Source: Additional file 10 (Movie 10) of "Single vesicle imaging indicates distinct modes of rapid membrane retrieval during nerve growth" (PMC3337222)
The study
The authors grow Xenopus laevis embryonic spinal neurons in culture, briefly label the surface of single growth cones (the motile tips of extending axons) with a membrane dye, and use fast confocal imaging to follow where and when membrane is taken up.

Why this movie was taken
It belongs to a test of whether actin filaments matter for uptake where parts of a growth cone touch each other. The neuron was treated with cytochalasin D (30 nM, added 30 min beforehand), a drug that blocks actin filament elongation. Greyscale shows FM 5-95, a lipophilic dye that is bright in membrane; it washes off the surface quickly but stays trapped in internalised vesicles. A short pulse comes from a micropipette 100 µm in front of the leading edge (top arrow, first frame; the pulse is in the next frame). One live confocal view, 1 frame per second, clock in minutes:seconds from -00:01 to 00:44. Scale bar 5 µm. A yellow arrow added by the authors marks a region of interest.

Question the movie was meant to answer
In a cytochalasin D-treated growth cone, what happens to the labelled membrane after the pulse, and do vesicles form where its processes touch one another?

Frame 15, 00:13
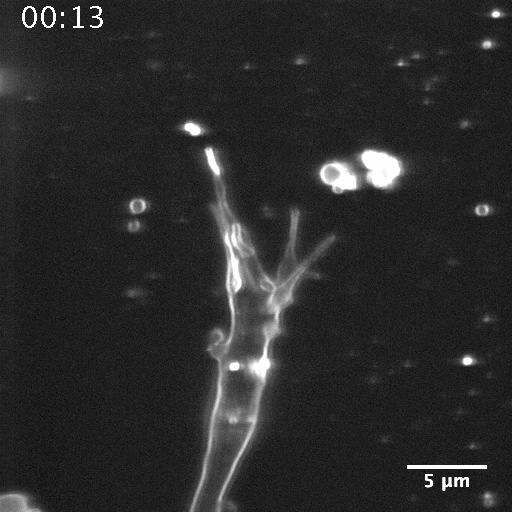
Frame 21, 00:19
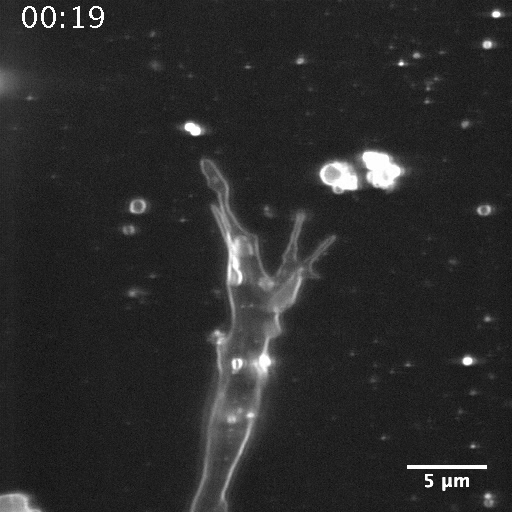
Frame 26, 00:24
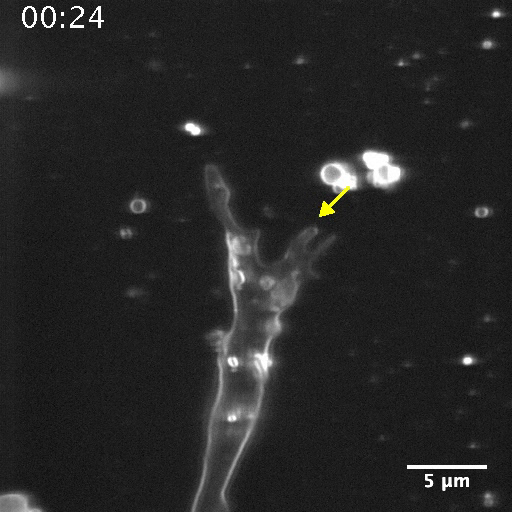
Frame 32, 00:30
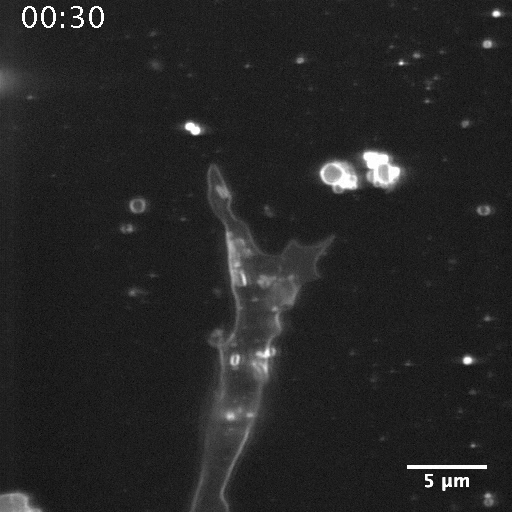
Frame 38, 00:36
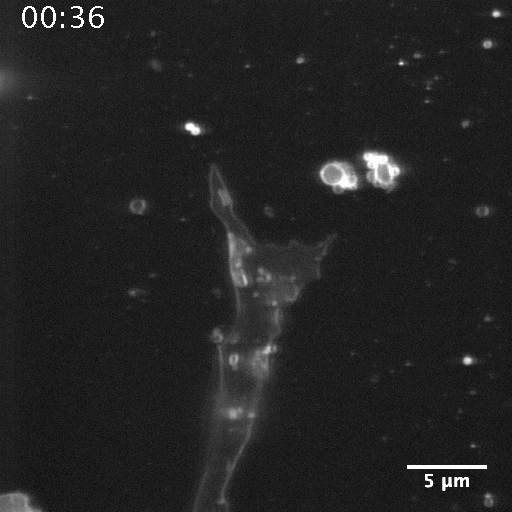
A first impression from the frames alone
A closing loop of margin becomes a ring, then splits into several small ring-like bodies that keep their dye under cytochalasin D. Frames: a loop stands at the V-shaped edge at 00:13-00:14, closes to a knot by about 00:16, is a ring nearly 1 µm wide by 00:24, breaks into a rosette by 00:27-00:30 and resolves into small rings by 00:36-00:42. Per the notes it loses only about a fifth of its signal from 00:24 to 00:44, while the thin sheet loses about 70% and loose fragments about half or more. Inference: membrane closed off where processes meet and then divided into smaller compartments within about 15 s, which suggests that closure and breakup need little new actin elongation. A macropinosome-like compartment shedding tubules or vesicles, or a multi-lobed fold with narrow openings, are alternatives. The stepwise breakup of one contact-derived body is not covered by the background.

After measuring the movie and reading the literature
A membrane pocket closes; its breakup is unproven
In the one drug-treated nerve growth cone filmed, one loop of membrane behind a cleft became a compact ring and then a three-lobed cluster that lost dye more slowly than the nearby surface, much as the paper shows for untreated cells, but neither full sealing nor a split into separate bodies is shown.

The tests that would settle this finding cannot be run here: no second dye pulse, no z-stack, and only one cytochalasin movie, with one event in one growth cone.

What is seen is that a loop of labelled membrane closes behind the cleft. It is open and touches the V-shaped margin in frames 15-16, is a compact knot by 17-19, and is left behind as a body about 1 µm across when the margin advances in frames 20-26. Drift and noise cannot produce this. The microscope was refocused just before, so any contact that started it was not recorded.

The claimed split is not shown. The body becomes a rosette and then three lobes round a gap, but it remains mainly one object, the dips between lobes stay at about half or more of the peak, and no lobe has a visible lumen. In the last two frames the lobes look like one curved band.

Dye retention leans towards a compartment that is closed or nearly so. From frame 24 to 46 the brightest part of the cluster falls by 26%, against 66% for one vacuole in the same cell, about two thirds for two extracellular rings and 78% for the left margin. Against this, the cluster's fall ranges from 6 to 32% with the background used, a neighbouring punctum falls 34%, the signal rises late, and the paper found 12 of 12 such vacuoles still open to a second dye pulse.

The paper makes the sequence ordinary. In untreated Movie 8 a loop at a cleft floor closes to a knot and gives separate puncta within about eight seconds (Figure 6A), and Figure 6C shows a closed-off contour replaced by several vacuole-like bodies. Figure 7 uses this very movie for a neighbouring filopodium where no vesicle forms, and shows that 30 nM cytochalasin reduces retrieval at contacts without abolishing it. The loop is not mentioned and is best read as a residual event.

The inference that closure and breakup need little actin elongation is untested: the dose is partial, there is one event, and breakup is not shown. I also asked whether the drug delays breakup. It does not look that way: untreated bodies in Movies 8 and 6 also stay lobed and joined for about 20 s. Left as new is one undescribed example in a treated cell.

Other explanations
1) Surface-connected vacuole or lobed fold with a narrow mouth. For: size fits the paper's 0.5-1.25 µm vacuoles, open in 12/12; lobes stay joined and merge at frames 45-46. Against: one vacuole in the same cell lost 66% while this lost about 26%, but n = 1. About 33%; overlaps with the 'narrow neck' form of the main reading.
2) Closed compartment that truly divides. For: progressive lobing, three maxima. Against: saddles never near background, one main object. About 20%, a subset of the main explanation.
3) Pre-existing group of small vacuoles brought into view by focus or rotation. For: refocus at frames 13-15, late signal rise, slow forward drift with neighbouring puncta. Against: continuous change from an open loop in a stable plane, frames 15-20. About 10%.
4) Noise, drift or display artefact. Against: drift 0.45 px or less, lobes ~60-70 grey levels above background with noise ~5. Under 3%.

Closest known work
Nearest: PMC3337222 (source, opened): same cells and dye; loop closure at a cleft followed by small vesicles in untreated growth cones, and residual retrieval in cytochalasin D. Left as new: only that one such closure, not described in the text, is visible in the cytochalasin movie.
PMC3358275 (opened by passages): FM1-43 bulk endosomes and donut-shaped bodies with surrounding vesicles at the amphibian nerve terminal; 4 µM cytochalasin D blocked the process. Differs: stimulated synapse, far higher dose, opposite outcome.
PMC8355319 (opened by passages): macrophage macropinosomes mostly form by collisions of adjacent ruffles, one ruffle area can give several. Differs: other cell, actin intact.
PMC9630563 (abstract only): large vacuoles fragment into tubules and vesicles in immune cells.
PMC4107917 (abstract only): bulk endosomes convert to vesicles without dynamin 1 and 3.

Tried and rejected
Delayed breakup under the drug: tested against untreated bodies and not supported, since Movie 8's left body alternates between one and four pieces to frame 29 and Movie 6's patch stays one main piece. Component counting does not show division in the main movie, and the same code is unstable on the two puncta visible in Movie 8 (1 or 2 pieces in frames 9-16), so it is a weak test. Saddle depth with a visible pair as control: lobes no better separated although farther apart. Boxes touching the left ring were contaminated; mask cut at x>=254. First debris boxes missed and one script failed; redone in a check. Focus or drift as sole cause: rejected for frames 15-20, not for the late rise. Searches for the same event in growth cones under cytochalasin found none. Movie 9 not opened.

